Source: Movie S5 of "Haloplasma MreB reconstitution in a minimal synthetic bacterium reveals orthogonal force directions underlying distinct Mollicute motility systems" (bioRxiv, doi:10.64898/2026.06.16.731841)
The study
MreB is a bacterial actin homolog. Haloplasma contractile, a bacterium with no detected peptidoglycan layer, has seven mreB genes in three clades (HA, HB, HC). The authors put all seven, or chosen subsets, into the wall-less minimal synthetic bacterium JCVI-syn3B and observe the living cells.

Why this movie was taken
It compares strains carrying different gene sets. Phase contrast, no fluorescent marker; cells are in buffer with 0.5% methylcellulose in a tunnel slide. Panel labels name the expressed proteins: the letter is the clade, the number the genome operon. The opening layout has eight panels: top row, syn3B original (parental, no added mreB), syn3B-Halo7 (all seven), B1-A1-B2-A2-C2, B2-A2-C2-A3-B4; bottom row, B1-A1-B2-A2, B1-A1-C2, B2-A2-C2, C2-A3-B4. A later layout has four HA-HB pairs: B1-A1, B1-A2, B2-A2, A1-B2. Blue text is an author annotation. The clock reads 0.0 s in the first frame and 10.0 s in the last; it may restart between layouts. Labelled scale bars are 5 µm; some bars are unlabelled and differ in length between panels.

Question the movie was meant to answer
How do cell shape and behaviour over time compare between strains with different MreB combinations?

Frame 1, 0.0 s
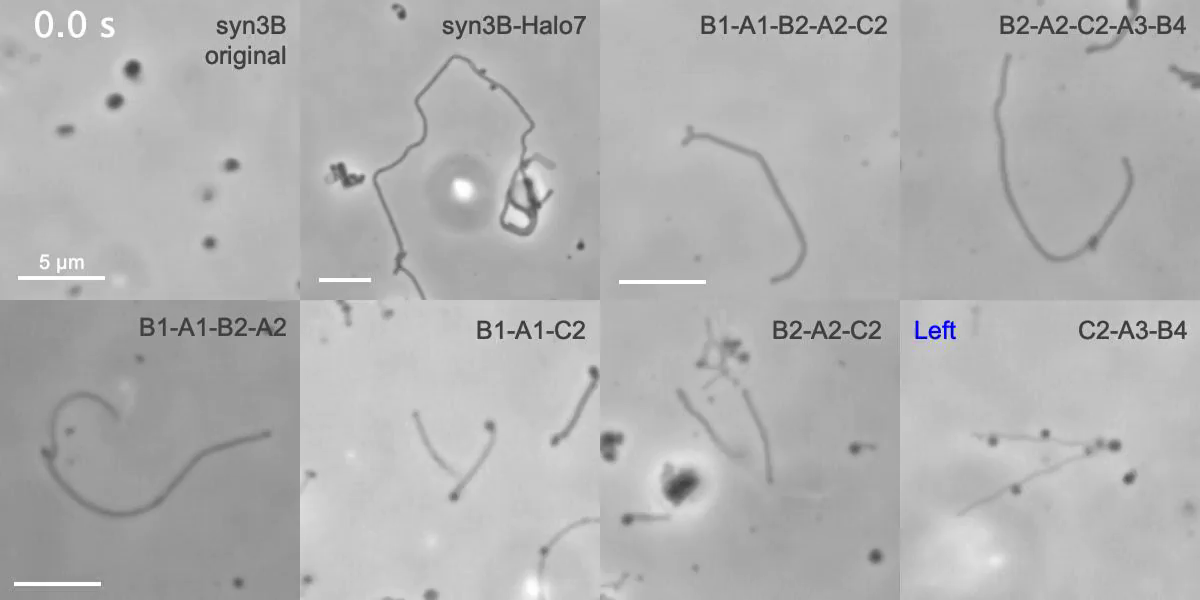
The system is a wall-less minimal cell, syn3B, bounded only by its membrane. With no wall and no added MreB, surface tension should round it up, and the parental cells are indeed compact, near-spherical bodies under 1 µm across. MreB polymerises, using ATP, into filaments that bind membranes. In walled bacteria it shapes the cell largely by guiding peptidoglycan synthesis, but here it could act only by mechanically supporting or bending the membrane. In Spiroplasma, MreBs have been linked to helicity and swimming, so the experiment asks which Haloplasma combinations give shape alone and which also give movement.

Shape already separates the strains. Halo7 cells form a kinked filament tens of micrometres long. The four- and five-gene strains form curved filaments of roughly 10–20 µm or more, some already carrying a sharp corner or a compact fold. B1-A1-C2 and B2-A2-C2 also make filaments, several with round bodies at their ends. C2-A3-B4 makes thinner threads with round bodies beside them, and these threads are finely wavy with a repeat of about 2 µm, as a shallow helix would be; the label "Left" probably marks it as left-handed. Round cells or debris persist beside the filaments, so elongation may not be uniform. Filaments could also reflect incomplete division, and a single frame cannot show whether bends are static, thermal or actively driven.

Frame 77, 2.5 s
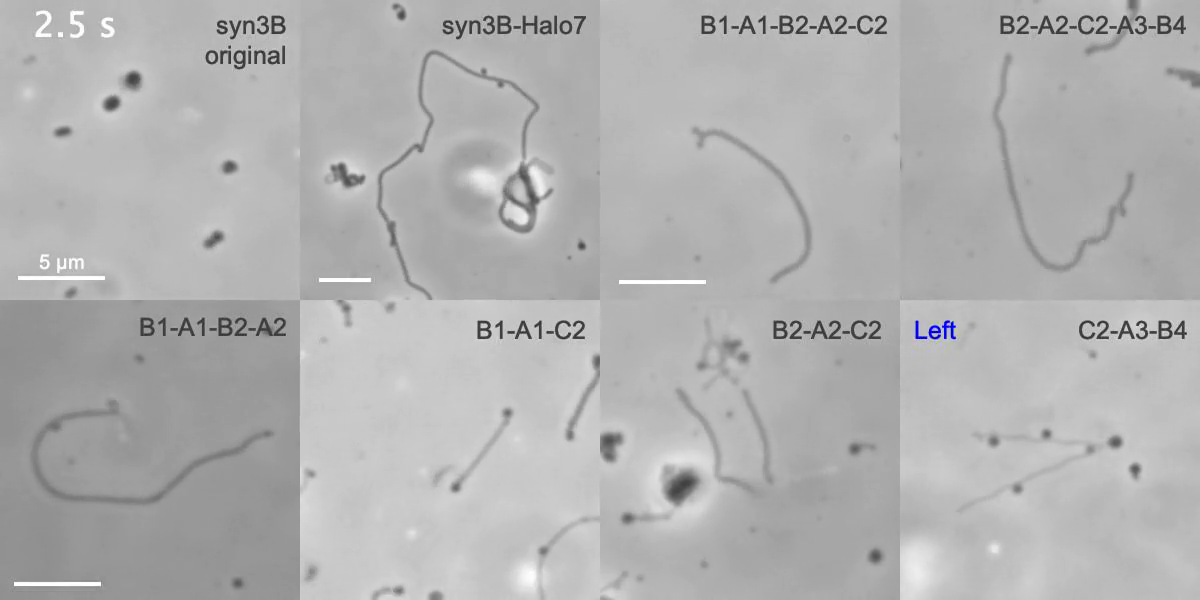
The multi-gene filaments are not fixed shapes: within fractions of a second they bend, kink and straighten again, and compact folds run along them, while parental cells only jiggle and drift passively. In B1-A1-B2-A2 a fold first moves about 4 µm away from the free end, lingers for about a second, then from 1.4 s runs some 9 µm toward the free tip by 2.5 s, the cell straightening out behind it. A similar fold in B2-A2-C2-A3-B4 climbs the short arm, drops to the bottom of the U by 1.4 s and climbs again. Movement in both directions fits poorly with thermal motion or with an elastic curl simply escaping off an end. MreB probably changes twist or curvature in one segment after another; in Spiroplasma, kinks form where helix handedness switches, but handedness is not resolved here.

Halo7 sharpens and relaxes corners, and from 1.4 s its lower part slides lengthwise by about 2.5 µm, shown by a small attached mark, as bends form above it.

Three-gene sets differ: in B1-A1-C2 one arm folds back and leaves focus while the bead-ended arm stays nearly straight, and B2-A2-C2 bends near its lower ends. C2-A3-B4 keeps its shape, so elongation does not guarantee rapid bending.

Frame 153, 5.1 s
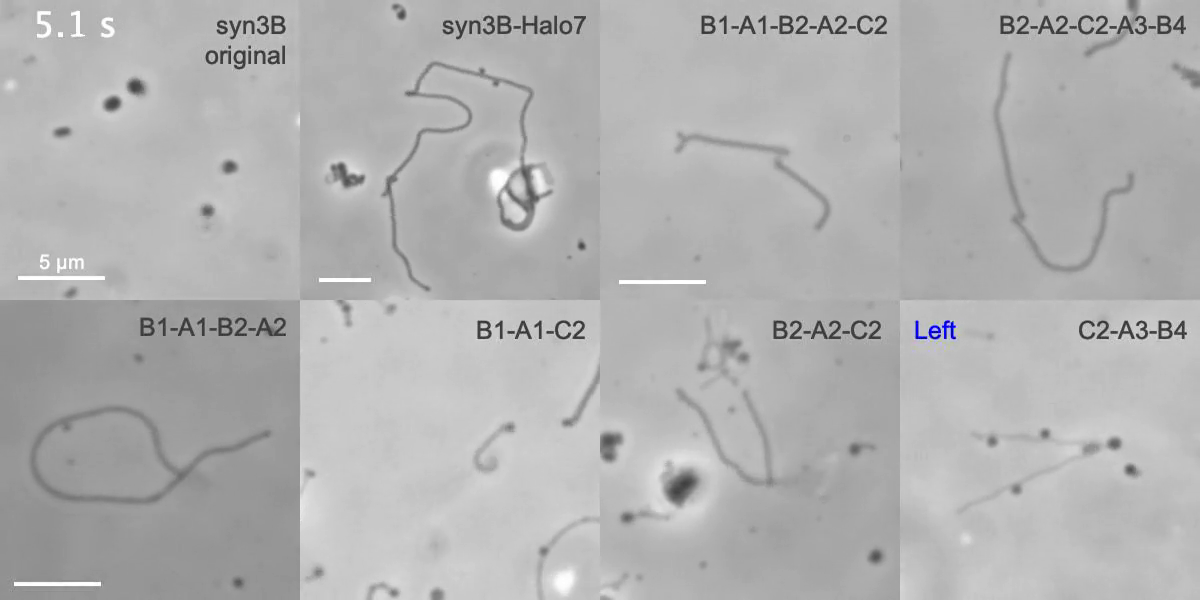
Bends now travel repeatedly along the multi-gene filaments. In B1-A1-B2-A2-C2 a corner appears near the forked end at 2.7 s and runs about 7 µm toward the free tip by 3.5 s, the cell straightening behind it. After a quiet second the resulting arc gains a sharp step near the fork, which also moves tipward, covering about 2 µm in the last 0.13 s. This fits segments switching curvature or twist in sequence, probably through MreB rearranging under the membrane. In B2-A2-C2-A3-B4 the wavy short arm smooths out, then the bottom of the U squares off and a small step forms in the long arm.

Halo7 deepens one indentation into a hairpin, and its lower part slides a further 4–5 µm by 3.6 s, bringing its tail tip into view: the growing hairpin is probably taking up length from the tail.

In B1-A1-C2 the bead-ended arm, straight for about 2 s, curls into a hook in under half a second, so straightness was a pause. The fold in B1-A1-B2-A2 runs off its free end, which swings across the other arm and stays there, perhaps through contact or sticking. C2-A3-B4 barely changes and parental cells stay compact, so background flow is an unlikely cause.

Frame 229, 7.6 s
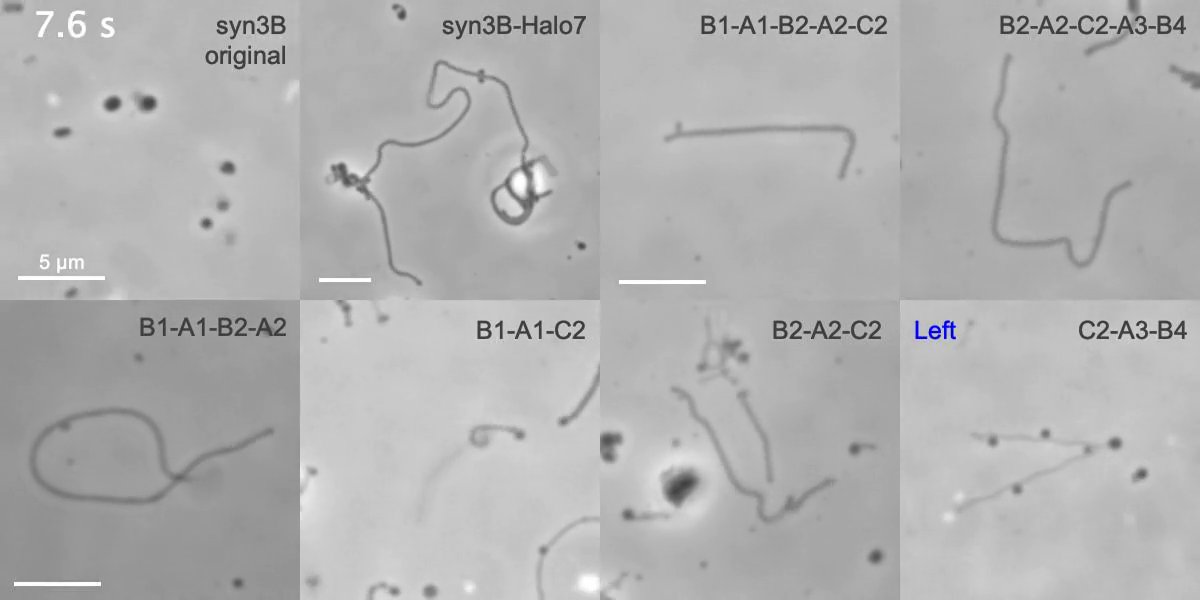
The clearest travelling bend is again in B1-A1-B2-A2-C2. Its first step runs on to near the free tip by 5.4 s, and a second corner starts near the fork and shifts about 7 µm toward the free end by 7.2 s while the straight part behind it lengthens, so neighbouring segments probably switch curvature or twist in sequence. Spiroplasma swims with travelling kinks, but this cell's forked end hardly moves, so no swimming results.

B2-A2-C2-A3-B4 moves its step up the long arm by 5.5 s, holds it there, then returns it from about 6.3 s. The step tightens into a compact node at 6.7 s, opens as a notch by 7.1 s, and becomes a right angle plus a tight dip in the last half second. A bend can therefore reverse direction and change form. Halo7 opens and re-forms its hairpin without further lengthwise sliding, and its midsection shifts against a clump of cells or debris.

B2-A2-C2 brings its sweeping lower end into focus as a zigzag, along which a small dark node moves toward the tip from 6.6 s, so three-gene cells also pass bends along. B1-A1-C2 keeps its hook, then tightens it late.

B1-A1-B2-A2, so active earlier, holds its loop almost unchanged, so activity comes in bouts, or contact restrains it. C2-A3-B4 keeps its V, and parental cells only jiggle.

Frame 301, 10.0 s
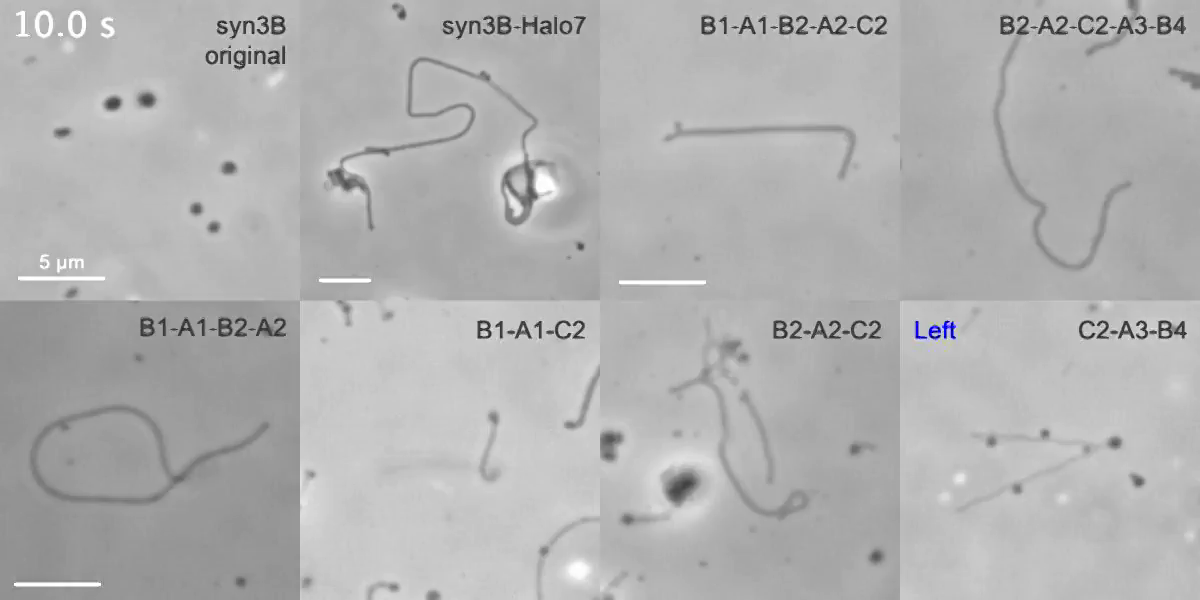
The most informative change is in Halo7, where lengthwise sliding resumes. The tail beyond the clump shortens from roughly 11 to 5 µm as the middle of the cell lengthens and the small attached mark slides away from the clump. The length from mark to tail tip stays near 11.5 µm, so the cell is drawing its tail past the clump rather than contracting, and its contact there must be loose. Active bending elsewhere probably pulls the tail; swimming isn't shown.

B2-A2-C2-A3-B4 rounds out its right angle within about 0.4 s, then by 8.8 s forms a kink in the long arm. B2-A2-C2 works its lower end from zigzag to loop while its upper end folds. In B1-A1-C2, the hook opens and its two arms turn in opposite directions, which implies internal bending rather than tumbling.

The corner in B1-A1-B2-A2-C2 stalls short of the tip. B1-A1-B2-A2 and C2-A3-B4 barely change, and the fine waves of the C2-A3-B4 threads have stayed in place for all 10 s, so this helix-like shape is static. Parental cells only jiggle, so elongation, helicity and activity remain separable.

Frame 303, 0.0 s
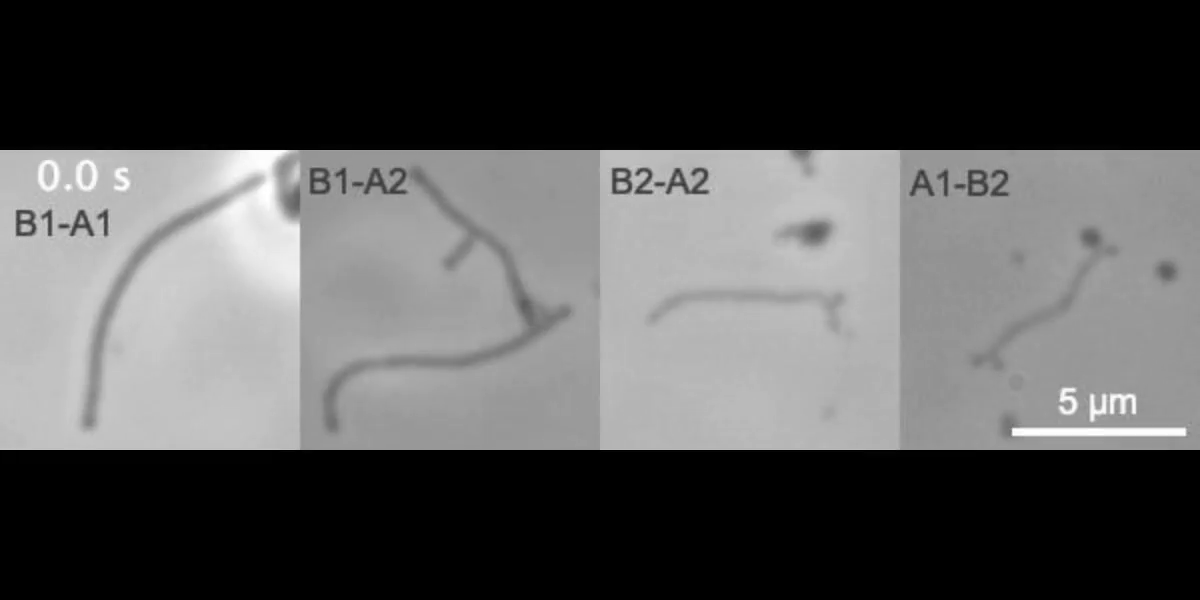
Two MreBs, one HA and one HB, appear to be enough to turn a round syn3B cell into a filament. The clock has restarted on different cells, so this is a new comparison rather than a later stage of the same ones. All four pairs include elongated cells without C2, including the cross-operon pairs B1-A2 and A1-B2, so HA and HB proteins from different operons probably work together. In earlier work, pairs of Spiroplasma MreBs also elongated syn3B and made it swim.

The pairs do not look equivalent. B1-A1 forms a smooth, thick arc about 10 µm long, and B1-A2 a similarly thick filament with a side branch and a junction that could be two cells touching. B2-A2 and A1-B2 are thinner, roughly 5–6 µm long, and forked at their ends. B1 may give broader membrane support, while forks might reflect incomplete division. One cell per pair is thin evidence, and one frame cannot show whether they bend actively.

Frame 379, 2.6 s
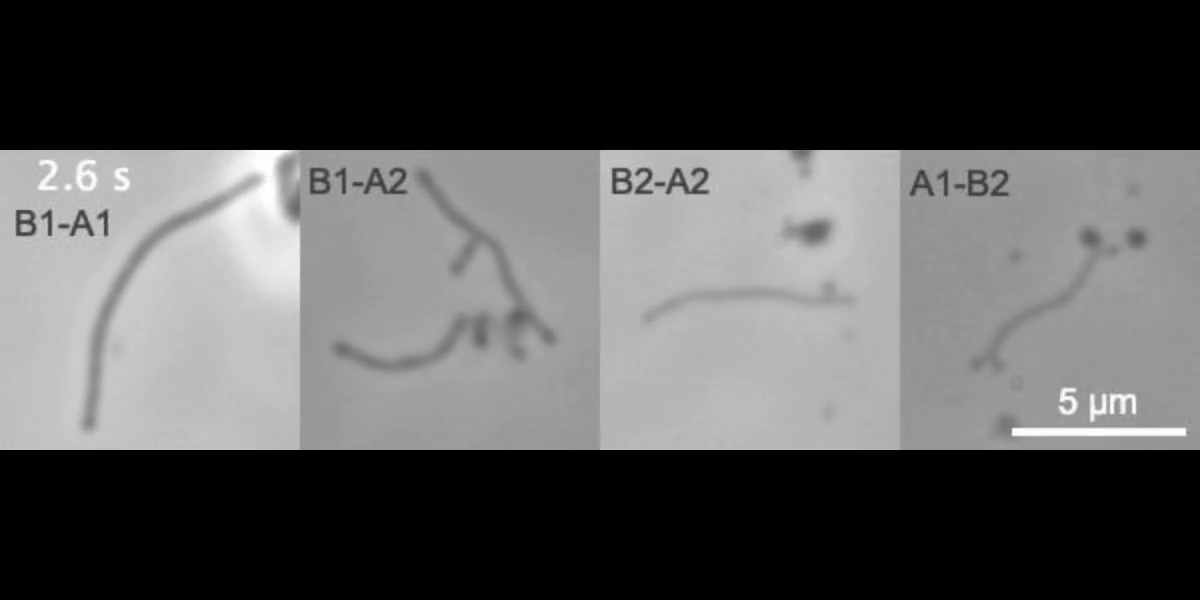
A single HA-HB pair can drive strong, fast shape change: in B1-A2, the lower arm winds into what looks like a tight coil. Within about 0.9 s its smooth stretch next to the junction becomes a compact fold, and by 2.6 s this is a row of short strokes roughly 1 µm apart, as expected when a helix passes in and out of focus. The remaining smooth part shrinks to about 4 µm while its tip swings from pointing away from the upper arm to pointing toward it, so the arm may be turning about its own axis as it coils. MreB probably shifts that segment's preferred twist and curvature; handedness is not resolved. The upper arm and side branch barely change, so the activity is local, or belongs to one of two touching cells.

B2-A2 flexes into a low wave, then straightens, while A1-B2 keeps a shallow zigzag whose corners flicker. Both fluctuate far more than the C2-A3-B4 threads did, but those may be stiffer or attached, so thermal motion remains possible in such thin filaments. B1-A1 holds its arc, though 2.6 s of stillness is too short to call it inactive.

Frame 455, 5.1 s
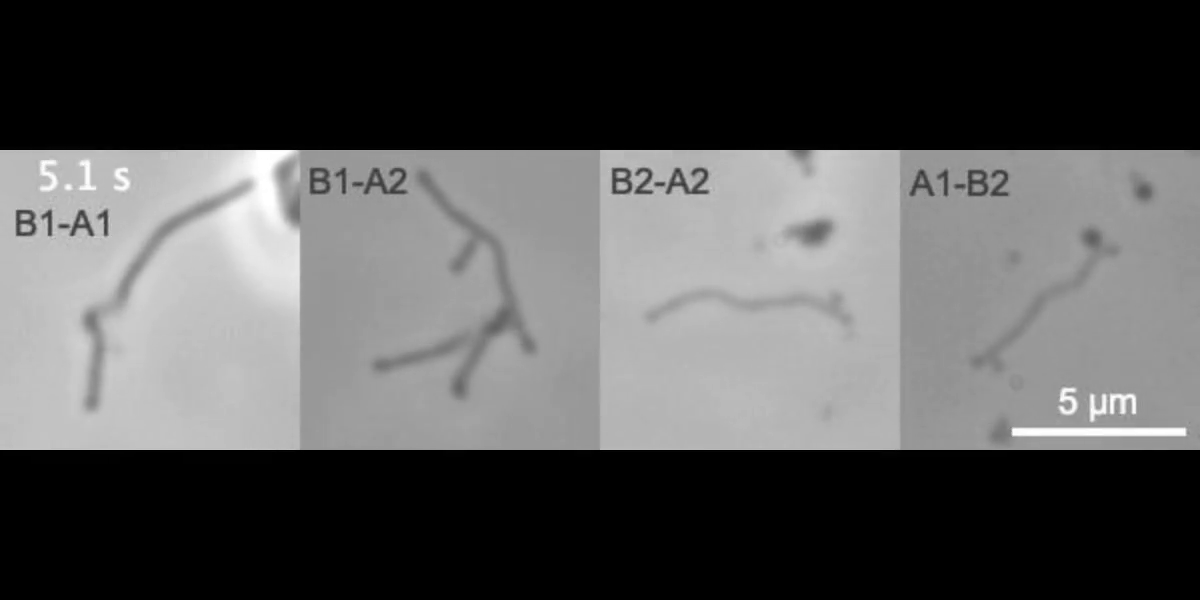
Twist stored in the coiled B1-A2 arm appears to be turning into larger folds. The tight turns merge by 3.8 s, open into one round loop at 4.2 s, then narrow to a teardrop and finally a straight stalk about 2.5 µm long, while the rest of the arm straightens and its tip draws inward. A twisted elastic rod can do this, its loop closing into two strands side by side or wound together, though an edge-on loop could look similar. MreB probably supplies the twist. The older side branch resembles this stalk, so it may also be a collapsed loop rather than a division fault or second cell.

B1-A1 ends its pause: its arc gains a corner at 4.6 s, which by 5.1 s becomes a dark spot next to a stretch that leaves focus. About 0.6 µm of visible length disappears, so the cell is probably twisting the corner into a small loop or helical turn, seen edge-on, rather than only kinking.

B2-A2 snaps between an arch, a sharp mid-cell dip and a nearly straight form, some changes within 0.1 s. That is abrupt for gentle thermal flexing but makes no loop. A1-B2 continues to flicker along its zigzag without a lasting change.

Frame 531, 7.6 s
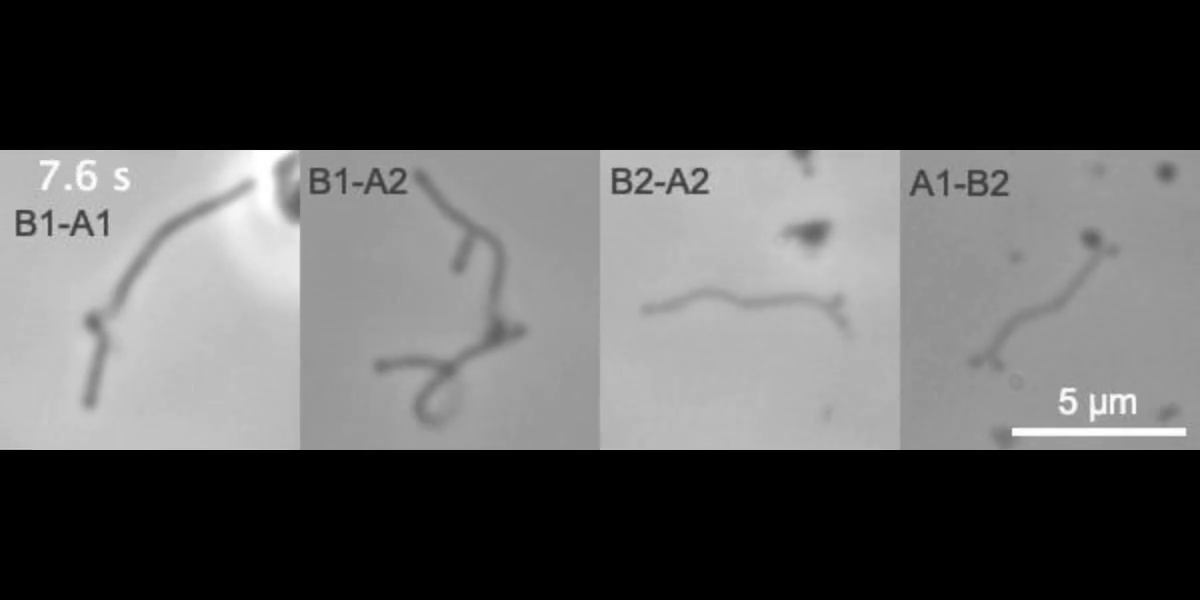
The B1-A2 cell reopens the loop in its lower arm, supporting the view that the stalk was a folded part of the cell. From 5.4 to 6.4 s the stalk crosses the arm and grows a hooked end. It straightens by 7.2 s, then becomes a round loop roughly 1 µm across within the next 0.4 s. My twisted-strand reading is now less secure, because an edge-on loop turning toward us would look much the same. The arm's tip barely moves, so the turning is probably internal bending and twisting driven by MreB. The short end beyond the junction leaves focus and returns at a new angle, showing motion in depth. The side branch stays closed, so its nature remains open.

B1-A1 keeps its tight turn while the segment beyond it bends by 5.6 s, then slowly straightens, so a bend can persist as its neighbour changes. The cell's visible length falls by a further 0.4 µm or so, as if slightly more of it has gone into the turn.

A1-B2 still flickers between smooth and sharp-cornered versions of the same S, and B2-A2 ripples with its ends nearly fixed. Neither forms a loop or passes a bend steadily along, so active bending is not established for either.

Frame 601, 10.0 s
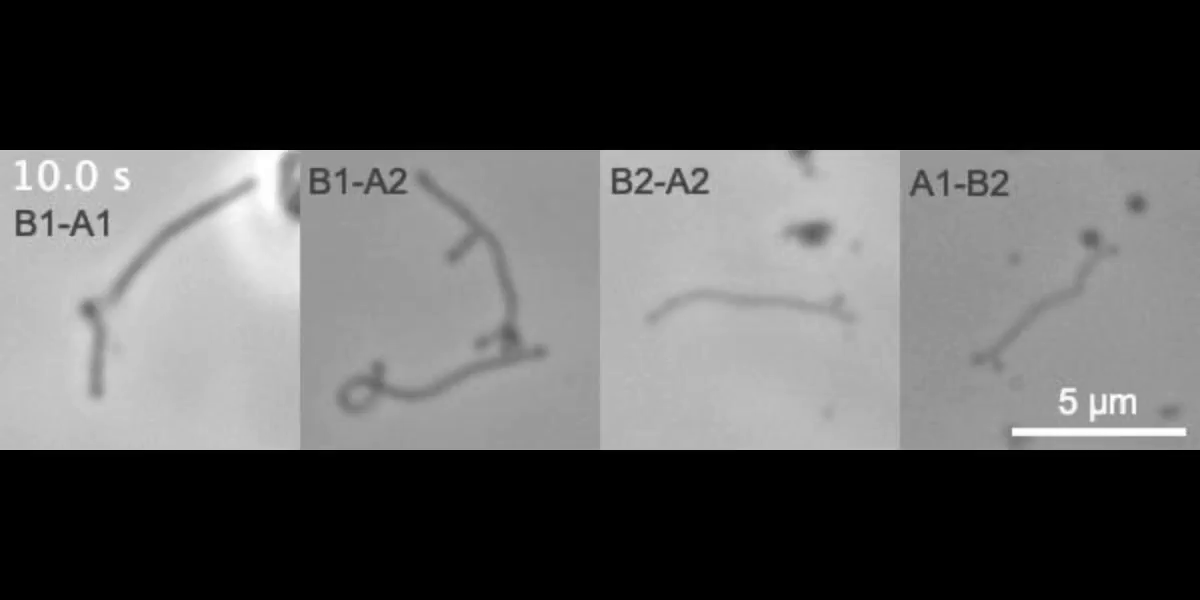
In B1-A2, the loop travels toward the free tip, so a bend can move along a cell with only one HA and one HB protein. Mostly between 7.6 and 8.8 s, the arm behind the loop lengthens from roughly 2 to 4 µm as the tail beyond it shrinks from about 2 to under 1 µm; then the loop slows near the tip. Neighbouring segments probably change curvature or twist in turn, although an elastic curl escaping toward a free end would look similar. This resembles the travelling corners and folds in the four- and five-gene cells, again without swimming.

A short prong emerges at the junction by 8.8 s, and the lower arm now runs almost straight through it into the short end. This favours two touching cells, but doesn't prove it.

B1-A1 keeps its tight turn, so its bends are longer-lived. A1-B2 shows a sharp corner at 10.0 s, but similar corners have come and gone throughout, so it marks no new state; B2-A2 still only ripples. Pairs therefore suffice for elongation, but their activity differs.

